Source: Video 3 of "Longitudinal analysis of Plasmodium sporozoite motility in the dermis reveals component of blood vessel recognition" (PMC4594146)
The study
The authors inject fluorescent Plasmodium berghei sporozoites, the malaria stage that mosquitoes deliver, into the ear skin of living, anaesthetised mice, and film how they move in the dermis and interact with blood vessels. They compare control parasites with mutants in two surface proteins, CSP and TRAP.

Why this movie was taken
It puts control sporozoites (WT, green) beside CSΔN sporozoites (magenta here, called far red in the caption), whose CSP lacks the N-terminal region. Both lines express mCherry; the colours are assigned. It is an overlay of two separately acquired videos, so the two types are not in the same tissue and contacts between colours mean nothing. Filming began 10 min after injection. Spinning-disk z-stacks (3–5 slices over 30–50 µm) were projected to one layer; the methods give a field of about 500 × 500 µm. The printed clock runs from 00:00 to 03:39 (min:s), about 1.8 s per frame. No vessel label is mentioned for this movie.

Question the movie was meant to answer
How does the movement of CSΔN sporozoites in the skin compare with that of control sporozoites?

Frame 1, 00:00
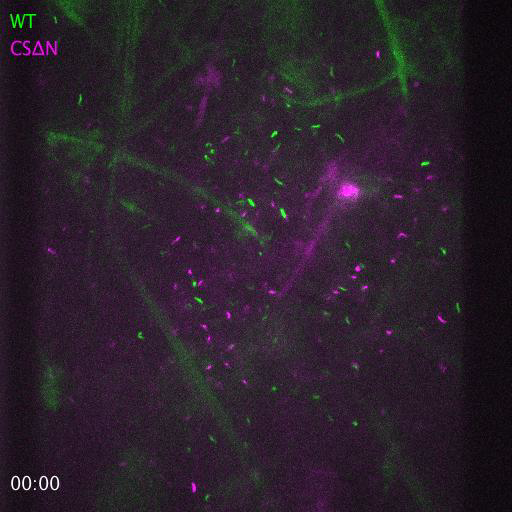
Sporozoites of both lines lie scattered through the dermis of the mouse ear, about ten minutes after a needle delivered them in place of a mosquito. Each is a single slender, curved cell roughly 10 µm long, and the short rods and commas of mCherry here fit that shape; the dot-like ones are probably cells seen end-on or lying partly out of the imaged slices. The long, broad fluorescent strands and the bright mass among the CSΔN parasites are far too large to be sporozoites and are probably autofluorescent hairs and follicle tissue.

Sporozoites move by gliding, without cilia or crawling protrusions. From other work, an actin-myosin motor beneath the membrane pulls adhesins such as TRAP rearward against the surroundings, driving the cell forward at about 1–2 µm/s. Gliding lets them leave the deposit and find a blood vessel that can carry them to the liver. CSP coats the whole cell, and its N-terminal region is thought to mask an adhesive C-terminal domain. Losing it may make CSΔN cells stick too early, and the experiment tests whether this alters their movement in skin.

Both populations are already dispersed as separate cells, but one frame cannot tell which are gliding. The two lines occupy different tissue, so their relative positions mean nothing.

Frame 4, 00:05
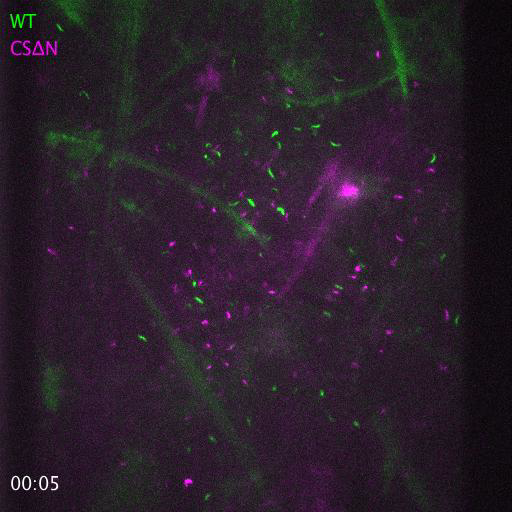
Some sporozoites of both lines are gliding, each along a curved path that tends to follow the bend of its own body. Among the WT cells, one just outside the upper WT group turns through a tight arc and another advances while staying slender. Each shifts by roughly a body length in five seconds, close to 2 µm/s if the field is about 500 µm wide. The hair-like strands stay put, so these are the cells' own movements rather than tissue drift.

CSΔN cells also move: one swings round into a compact bend, and several others advance and reorient. At least some cells lacking the CSP N-terminal region can therefore still drive the gliding motor and release their adhesions, so the loss does not abolish movement.

Many cells of both lines barely shift, including a scattered group of CSΔN cells and several WT rods. They may be stuck, pausing or dead, and five seconds is too short to tell, or to compare how many of each line move.

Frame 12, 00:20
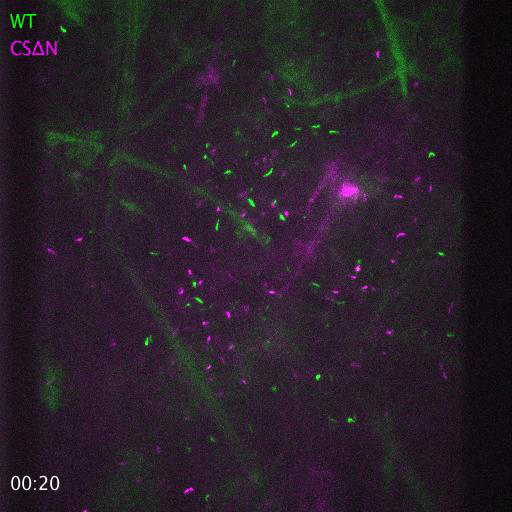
Over fifteen seconds the movers and non-movers separate more clearly in both lines. One WT sporozoite glides sideways nearly end-first for about 20–25 µm, roughly 1.5 µm/s if the field is 500 µm, and its steady progress fits continuous cycles of adhesion and release. Other WT cells turn as they advance, and the tight WT cluster loosens as some members leave while at least one stays put.

Some CSΔN cells also keep gliding. One covers about 15 µm, stretching out as it advances and then slowing, and another near the tissue edge travels a similar distance. A third uncurls from a compact bend without moving far. The mutants' motor and adhesion turnover can therefore sustain movement, not just a brief twitch.

Many CSΔN cells, and several WT ones, have still not moved. That makes a momentary pause less likely, though not impossible. A few cells fade or appear, probably by gliding through the imaged depth. The proportions moving remain uncounted.

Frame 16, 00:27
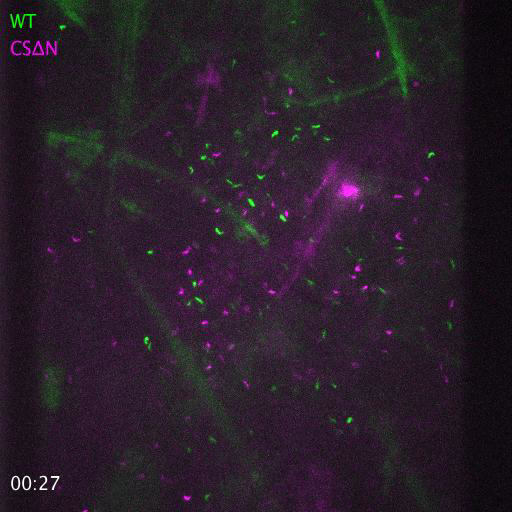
Gliding sporozoites of both lines mix turning with short, fast runs. Several WT cells cover 13–17 µm in these seven seconds, about 2–3 µm/s, while others mostly bend. Beside the hair-like strand, one WT cell goes from a gently curved rod to a sharp V while advancing only about half a body length, and a neighbour swings from upright into a compact comma. Collagen probably forces such turns by blocking the leading end while the motor keeps pushing. A dive through the imaged depth, or movement between slices, could also distort these outlines.

CSΔN movers do much the same, over somewhat shorter distances. One folds into a tight bend, then re-extends in a new direction about a body length away, near 1.5–2 µm/s, while another curls into a C almost in place. The mutants can therefore still reorient as well as glide.

A large set of CSΔN cells, including most of the lower cluster, remains fixed, as do several WT cells. Prolonged adhesion fits the mutants, but dead or trapped cells would look alike.

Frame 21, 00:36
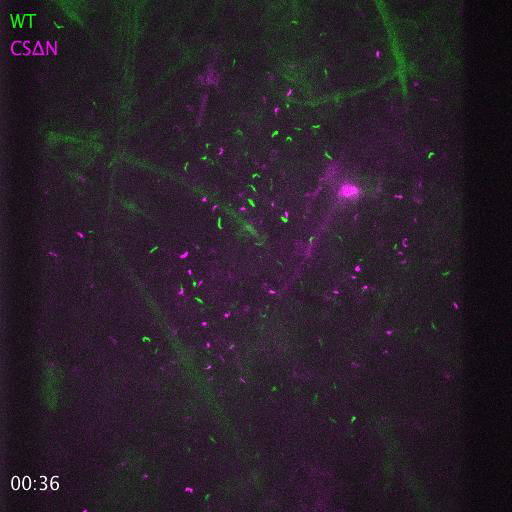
WT sporozoites near the hair-like structures combine forward gliding with sharp turns. One travels sideways for roughly 15–20 µm in nine seconds, about 2 µm/s, then swings downward. Another leaves the upper WT group at a similar pace after turning. A third hooks into a tight bend beside the hair-like strand and re-emerges upright, slender and only slightly displaced. A bend that resolves into progress along a new heading fits a cell steering round an obstacle, probably matrix, while its motor keeps working.

CSΔN movers remain active, but those I can follow cover less ground here, mostly about a body length or less. One straightens and then curls into a nearly closed ring, and others pivot in place. Turning within a small area fits adhesions that release unevenly, though different local tissue could do the same.

Most of the lower CSΔN cluster has now stayed fixed for 36 seconds, as have several WT cells. Immobility is therefore not unique to the mutant, and this small sample cannot establish a difference.

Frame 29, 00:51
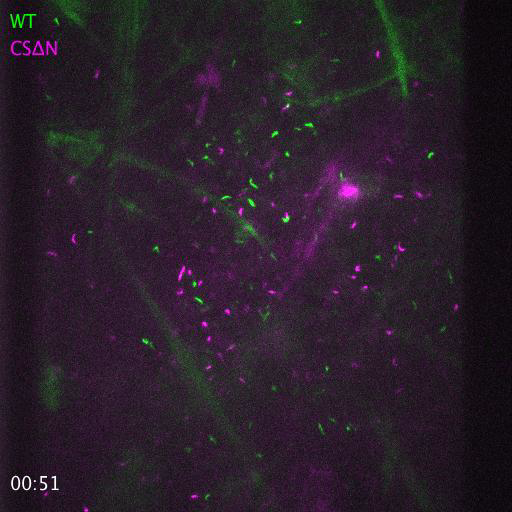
Gliding sporozoites of both lines alternate between turning and advancing. One WT cell breaks from the upper WT group: it turns from sideways to upright and edges away about 17 µm in 15 s, roughly 1 µm/s, while its immediate neighbour stays fixed. Such different behaviour in almost the same spot points to each cell's own adhesion state or motor activity, or to very local matrix. Another WT cell that had already left the group swings round and covers about 30 µm of path at 2 µm/s, dimming and brightening on the way, probably after dipping through the imaged depth.

One CSΔN cell bends nearly in place, then stretches and glides about 15–20 µm over the last six seconds. Its shift from bending to rapid progress would fit a held adhesion letting go, or a cell finding a passage. It also weakens my earlier impression that the mutant movers cover less ground. The ring-shaped CSΔN cell opens into a hook with little progress.

Most of the lower CSΔN cluster and several WT cells remain essentially in place after 51 s, so brief pausing is less likely, but adhesion, trapping and death remain indistinguishable.

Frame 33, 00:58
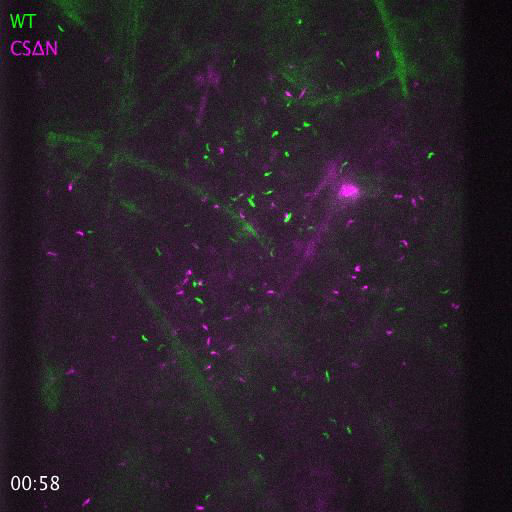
Several CSΔN sporozoites in the lower cluster, which I had lumped with the fixed cells, now show signs of life. Two go from dots to short rods while shifting only a few micrometres, and another nearby dims and moves about half a body length. Their neighbours hold still, so tissue drift is unlikely. Pivoting on a held adhesion, or tilting into the imaged plane, would explain this, and death now looks unlikely for these cells.

The fastest movement here is also mutant. A faint CSΔN cell leaves the side of the hook-shaped one, which stays behind, and glides about 26 µm along a nearly straight line in seven seconds, roughly 3.5 µm/s. Another CSΔN cell, far from the cluster, stretches and advances about 20 µm, mostly in the last four seconds. Such a burst after near-standstill again fits adhesion release or a newly found gap in the matrix.

WT cells continue to glide near 2 µm/s. One in the upper WT group covers about 16–18 µm, passing a neighbour that stays put, while another swings from upright to sideways without travelling.

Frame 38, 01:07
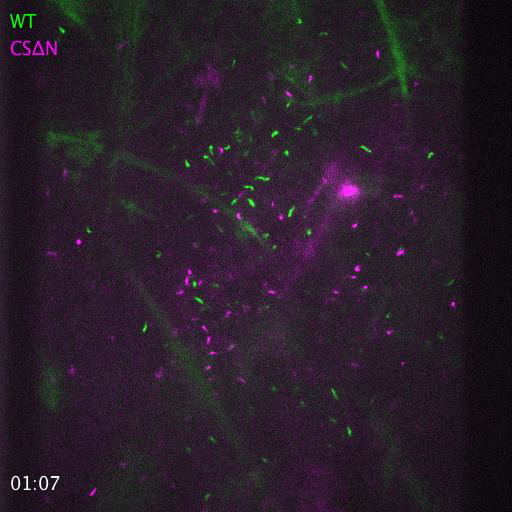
WT sporozoites again show the link between body curvature and path. A cell that had left the upper WT group sweeps from upright to sideways along one smooth arc, covering about 25 µm in nine seconds, or close to 3 µm/s. A gently curved cell pushed steadily by its motor would trace such an arc where little matrix blocks it. A WT cell lower in the tissue stays slender and advances about 18 µm on a nearly straight course, while several WT neighbours in the upper group do not move.

CSΔN movers range widely. The faint cell that left its hooked neighbour keeps to a nearly straight course for almost another 30 µm at close to 4 µm/s, then fades, so a mutant can cycle its adhesions as fast as any WT cell here. Another glides about 17 µm, mostly in the first five seconds, then slows and shortens. Adhesions that hold too long could brake it, but so could an obstacle or a dive through the imaged depth. The hooked cell folds compactly with little progress.

Most of the lower CSΔN cluster still only pivots or holds still, so glides and long arrests coexist in both lines.

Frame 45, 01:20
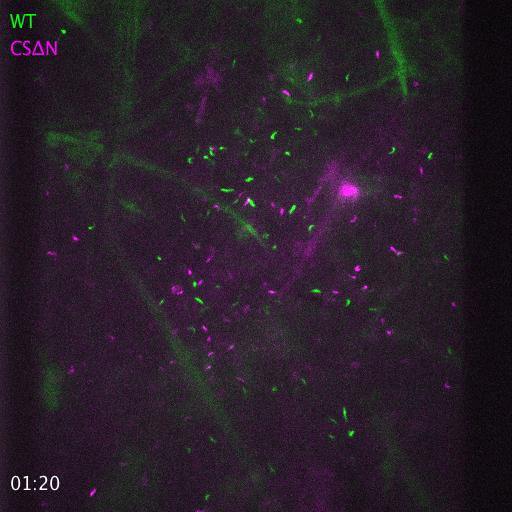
WT sporozoites sustain gliding even while changing course. The cell that swept along the smooth arc bends into a V and follows a shallow U-shaped path of roughly 30 µm in 13 s, then slows and curls. Two neighbours in the upper WT group glide on parallel courses, one covering about 20 µm while the other slows and shortens. Separate matrix channels could guide the cells, and their differing progress points to separate control of adhesion or local resistance.

A CSΔN cell from the lower cluster hooks round and glides out along a new heading, covering about 30 µm of path at over 2 µm/s before dimming, probably as it tilts toward the edge of the imaged depth. So cells there can shift from local turning to fast travel. Beside its starting point, a fixed CSΔN rod turns into a ring-shaped outline. One cell circling tightly between slices could give this, but a second, fainter cell had just appeared about a body length away, so the ring probably combines two. Several other cluster members remain fixed, as do some WT cells.

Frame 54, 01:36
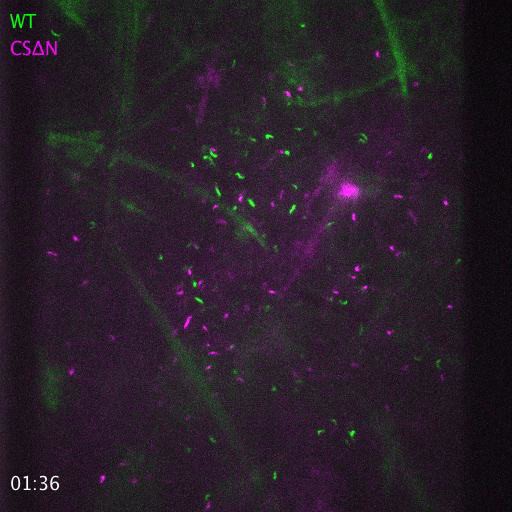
Both lines still contain gliding and arrested sporozoites, but here the steadiest run belongs to a CSΔN cell. It enters the imaged depth, glides slender and nearly straight toward the lower CSΔN cluster, and covers roughly 40 µm in 13 s, about 3 µm/s and fastest at the end. The CSΔN cell that had hooked out of the cluster also brightens again and travels about 40 µm before turning. Mutants can therefore cycle adhesions as smoothly as WT, weakening any idea that uneven progress marks the line. Another CSΔN cell, far from the cluster, glides about 16 µm, then halts, as strong adhesion or an obstacle would cause. The ring-shaped outline fades and leaves a comma in place.

The WT cell that had curled resumes gliding, covering about 30 µm at 2 µm/s, so a tight turn need not lead to arrest. Of the two parallel WT cells, one now mostly turns, while the other keeps gliding for about 20 µm.

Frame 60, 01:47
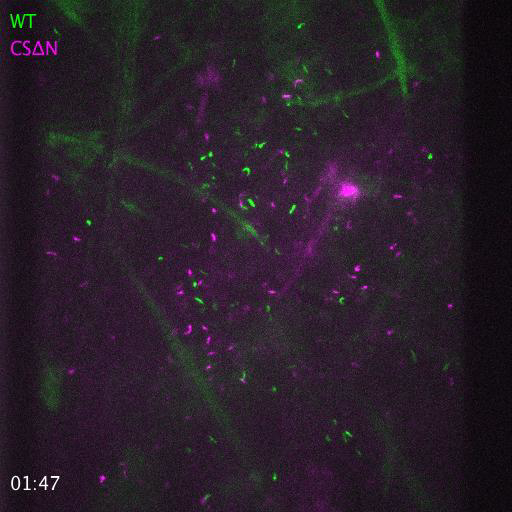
The CSΔN sporozoite that made the long straight run now nearly stops among the lower CSΔN cluster, shifting only about a body length while it shortens and curls into a comma. Its motor worked smoothly seconds earlier, so an adhesion that fails to release or local matrix resistance probably stalled it; a dive through the imaged depth could also foreshorten it. Another CSΔN cell still glides, covering roughly 14 µm in 11 s, while one below the follicle-like mass stays put for several seconds, then moves slightly and dims, probably sinking out of view.

WT cells are no more uniform. One in the upper centre glides steadily for about 20 µm at nearly 2 µm/s, another manages only about 1 µm/s, and a third hooks into a C with little progress. Several others do not move.

A CSΔN cell bends into an arc that seems to wrap a fixed WT cell, but this is only the overlay. Arrest can thus follow fast gliding in CSΔN, so immobility at one moment does not identify a permanently disabled cell.

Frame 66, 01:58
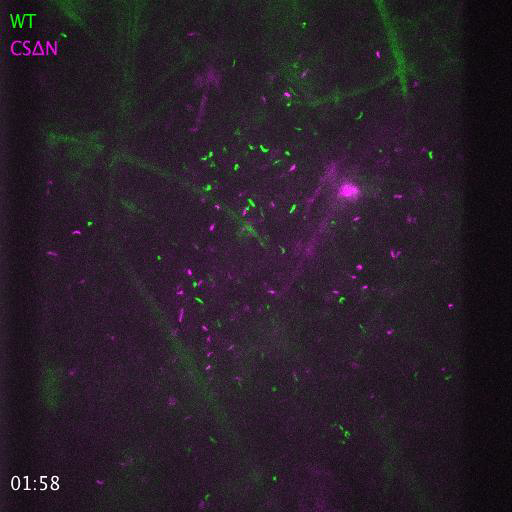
Arrest proves reversible in both lines. The CSΔN sporozoite that had stalled beside the lower cluster turns in place for several seconds, then straightens into a slender, upright rod and shifts about 15 µm. Its motor and adhesins still work, so it was probably held by a lingering adhesion or blocked by matrix until it found a new heading; four cluster neighbours beside it stay fixed. The C-shaped WT cell likewise unbends and advances about 10 µm, then shortens again.

Progress elsewhere is uneven. A CSΔN cell in the middle of the tissue glides about 15 µm over nine seconds and then stops, still extended, so foreshortening by a dive does not easily explain the halt. Another, far from the cluster, covers about 35 µm on a smooth arc at roughly 3 µm/s. The CSΔN arc contracts into a compact bend with little progress. One WT cell glides about 14 µm, then slows, while several other WT rods remain motionless.

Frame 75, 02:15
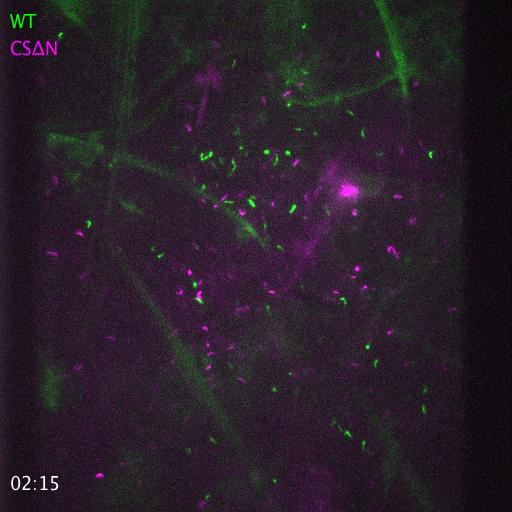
Several CSΔN sporozoites are now curling tightly with little travel. The rod that had broken from its stall glides about 25–30 µm back beside fixed members of the lower cluster, mostly in the first ten seconds, then bends into a compact hook. Near the follicle-like mass, another goes from rod to small ring almost in place, and a V-shaped outline nearby becomes a hooked loop. Sporozoites circle on flat surfaces (PMC3116815), so adhesion at one spot or a small matrix pocket could confine a working motor to such turns. Slow circling near blood vessels is also known from other work (PMC10205706), and vessels are unlabelled here. One CSΔN cell in the middle of the tissue nevertheless appears to pause, stretch and advance, so coiling is not the mutants' only behaviour.

WT cells also turn in place: one in the upper group cycles from compact to C to S with little net movement. Another slips 15–20 µm away from a motionless neighbour in about seven seconds, and a third glides about 20 µm, then stops as a dot, perhaps end-on. Both lines therefore still mix runs, local turning and arrest.

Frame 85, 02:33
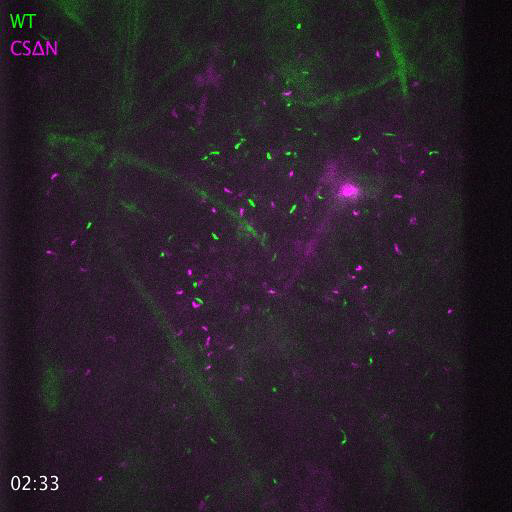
Tight curling proves temporary in CSΔN sporozoites: both coiled cells below the follicle-like mass open into short rods, and the hook in the lower cluster relaxes into a C, yet none shifts much more than about half a body length. A motor still turning or pivoting the cell around a lingering adhesion would do this, as would a cell circling in a tight matrix pocket; tilting through the imaged depth could also contribute. Other CSΔN cells travel freely. A faint one in the upper tissue slips away from a stationary neighbour and covers about 35–40 µm in 15 s, near 2.5 µm/s, before fading, and one near the smaller CSΔN hair-like strand glides about 20 µm and dims.

WT cells keep gliding too. One turns from upright to sideways and covers about 25 µm; its neighbour travels a similar distance before curling, both near 1.5 µm/s, and a third runs nearly 40 µm at over 2 µm/s. A dot-like WT cell becomes a rod nearly in place, which supports an end-on view. Two other WT rods and much of the lower CSΔN cluster stay fixed, so arrest still occurs in both lines.

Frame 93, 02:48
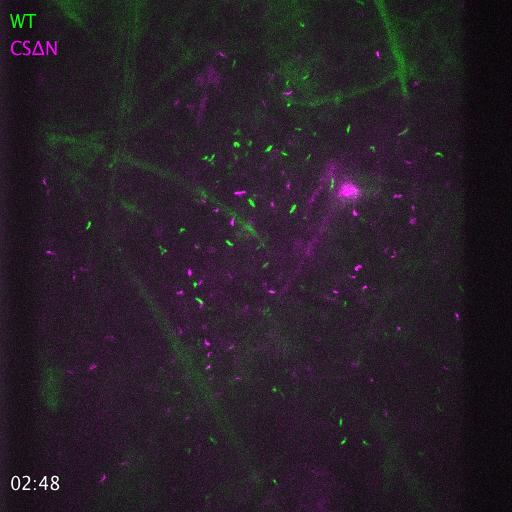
Individual sporozoites switch between arrest and gliding within seconds. The clearest switch is a CSΔN cell far from the lower cluster. After more than two minutes of turning within a space of about 12 µm, it straightens and glides off, covering about 34 µm in 15 s, while a motionless CSΔN neighbour stays behind. A second CSΔN cell, beyond the follicle-like mass, glides about 36 µm at a similar 2.4 µm/s before stopping. A third holds almost still until about 02:41, then stretches out and advances roughly 12 µm. Release of a held adhesion or escape from a matrix pocket would fit such late starts; a cell that had been circling a vessel could look the same.

A WT cell does the reverse, gliding about 15 µm in the first nine seconds and then nearly stopping while staying extended, as a new adhesion or an obstacle would cause. Another WT cell swings from sideways to upright along a steady arc of about 18 µm, near 1.2 µm/s. In the upper WT group, one of two close neighbours moves off while another cell curls compactly.

Two bright WT rods and many CSΔN cells remain fixed, so arrest still occurs in both lines.

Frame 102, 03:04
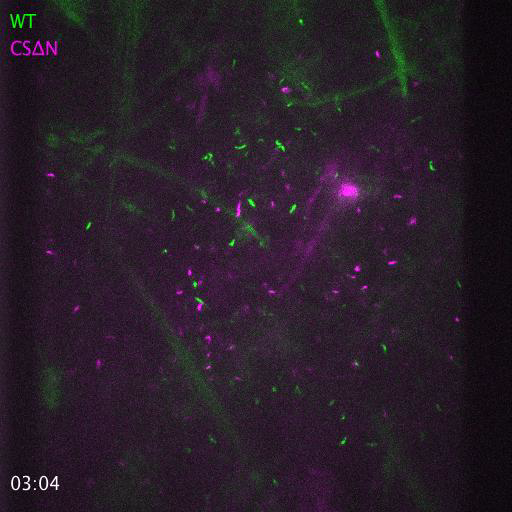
Tight coiling again proves reversible in the CSΔN line. The dim ring-shaped mutant below the follicle-like mass opens into a bright, straight rod within about half a body length, as if its motor kept turning it around a held adhesion or inside a small matrix pocket. The CSΔN cell that had left its long-held turning site glides steadily on for about 30 µm, near 2 µm/s, so the long confinement did not damage its motor. Two more CSΔN cells converge into one outline nearly 20 µm long, too long for one sporozoite, so they probably overlap in depth or follow the same passage.

One upright WT cell holds for about seven seconds, then glides roughly 15–20 µm and dims, consistent with delayed adhesion release. Another hooks sharply and advances only about a body length. Two bright WT rods and much of the CSΔN cluster stay fixed.

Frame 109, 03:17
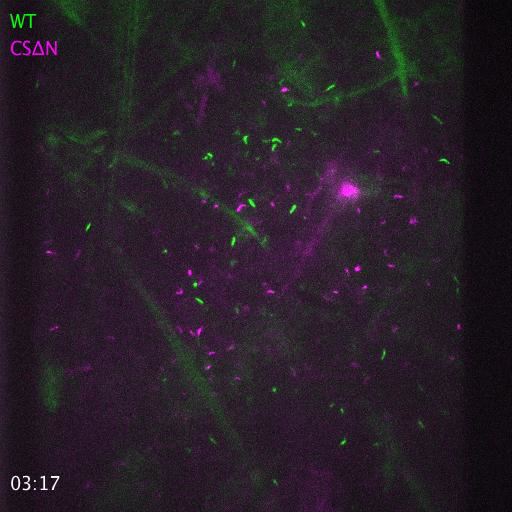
Sporozoites of both lines keep their motors running in very small spaces. A WT cell low in the tissue advances about 10 µm, then swings back almost to its start, which fits a curved cell circling in a matrix pocket. Another near the tissue edge turns from upright to sideways, shifts about 15 µm, then slows and arches. In the upper WT group, neighbours fold into C shapes with little progress.

Two CSΔN cells travel. The one that escaped its turning site turns aside but still covers about 30 µm at 2 µm/s. In the lower cluster, a cell dims, and what is probably the same cell reappears, stretches into a rod and glides on, ending about 25 µm away in a V-shaped outline that may include a neighbour. A dive and return through the imaged depth would explain the gap. The overlong CSΔN outline shortens within about six seconds into one curved, sporozoite-sized cell, supporting the idea that two cells overlapped.

The two bright WT rods and several CSΔN cells below the follicle-like mass stay fixed, so long arrest persists in both lines.

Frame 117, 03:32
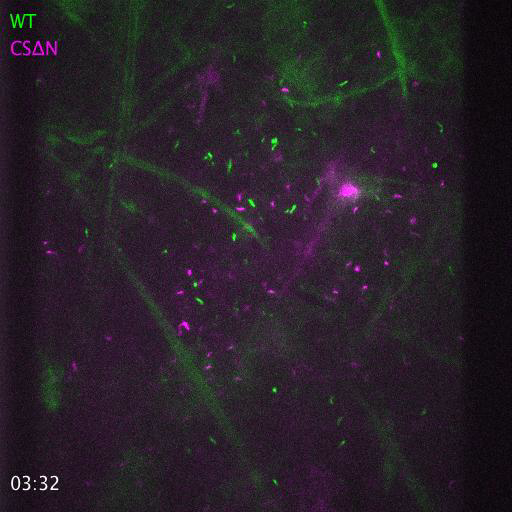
Gliding in the WT line stays coupled to turning. One cell in the upper WT group straightens from a C, swings sideways, then curves round to upright, covering about 30 µm in 15 s, close to 2 µm/s. A working motor driving a curved cell would trace such an arc, though matrix may have guided it. Its neighbours compact almost in place. A lower WT cell advances roughly 15 µm and fades, probably leaving the imaged depth, while the arched cell near the tissue edge shrinks to a bright dot and stays there, perhaps end-on or tightly curled. In the last frame the WT hairs, other dim WT tissue and a long-fixed WT dot all brighten together, so the WT tissue is probably starting to shift in depth.

In the CSΔN lower cluster, the V-shaped outline breaks into separate pieces and then a bright hook forms a short distance away. This supports the suspicion that the V included a neighbour, and the hook may too. Elsewhere a C-shaped CSΔN outline resolves into two rods that then barely travel.

The two bright WT rods and several CSΔN cells below the follicle-like mass remain fixed, so prolonged arrest still occurs in both lines.

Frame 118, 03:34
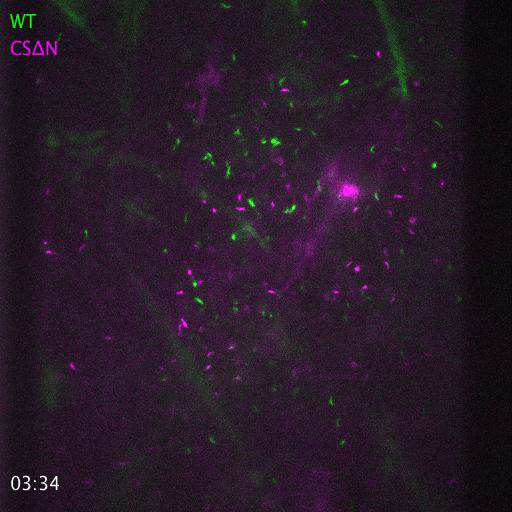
Little of the change in the WT recording over these two seconds is gliding. The hair-like strands dim sharply together, while dim WT sporozoites appear in the upper group and the middle of the tissue, and several lower ones vanish, including a bright dot. Motors working independently could not do this in step, so the WT tissue or focus probably shifted in depth; hairs sit near the skin surface, so the view may now reach slightly deeper dermis. The long-arrested bright WT rods stay in place, so there was little sideways drift. WT cells that appear or brighten now should not be read as arriving.

The CSΔN recording is steady, as its unchanged follicle-like mass shows, so small changes there are more trustworthy. The hook in the lower cluster opens into a short, bright rod beside a dimmer piece, which fits either one cell unbending or two neighbours separating. Another mutant goes from a dot to a short curved rod with little travel, probably by pivoting or tilting into view. Most other CSΔN cells remain fixed.

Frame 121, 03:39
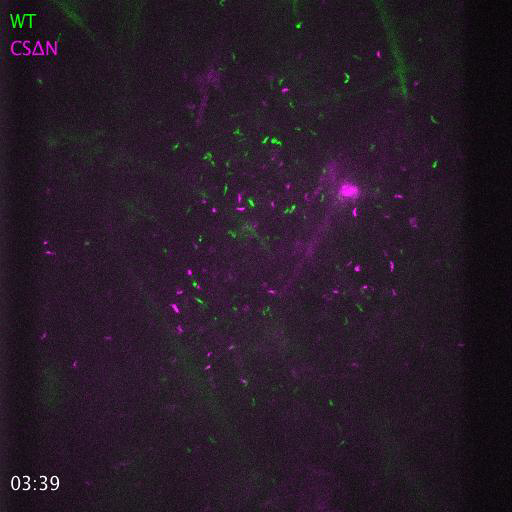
Sporozoites of both lines are still gliding at the end, about 14 minutes after injection. In the CSΔN lower cluster, the bright rod pulls away from the dimmer piece, covering about 17 µm in five seconds (roughly 3 µm/s), while that piece stays behind. This settles the earlier doubt in favour of two neighbours separating, one probably free of its adhesions and the other held or trapped. Below the follicle-like mass, another mutant extends into a curved upright rod almost in place.

One WT cell glides end-first at a similar pace, slender and nearly straight. The WT dot near the tissue edge opens into a short rod, consistent with an end-on or curled cell. The bright WT rods and many CSΔN cells remain fixed.

Losing the CSP N-terminal region therefore does not prevent gliding, turning or recovery from arrest here. Tracking the bright cells up to the WT depth shift suggests that fewer mutants travel at any one time: about 14% move at least 12 µm in 20 s, against 26% of WT. Those that do travel go at the same median speed, about 1.3 µm/s. With one recording per line, this points to lost time rather than lost speed without proving it.

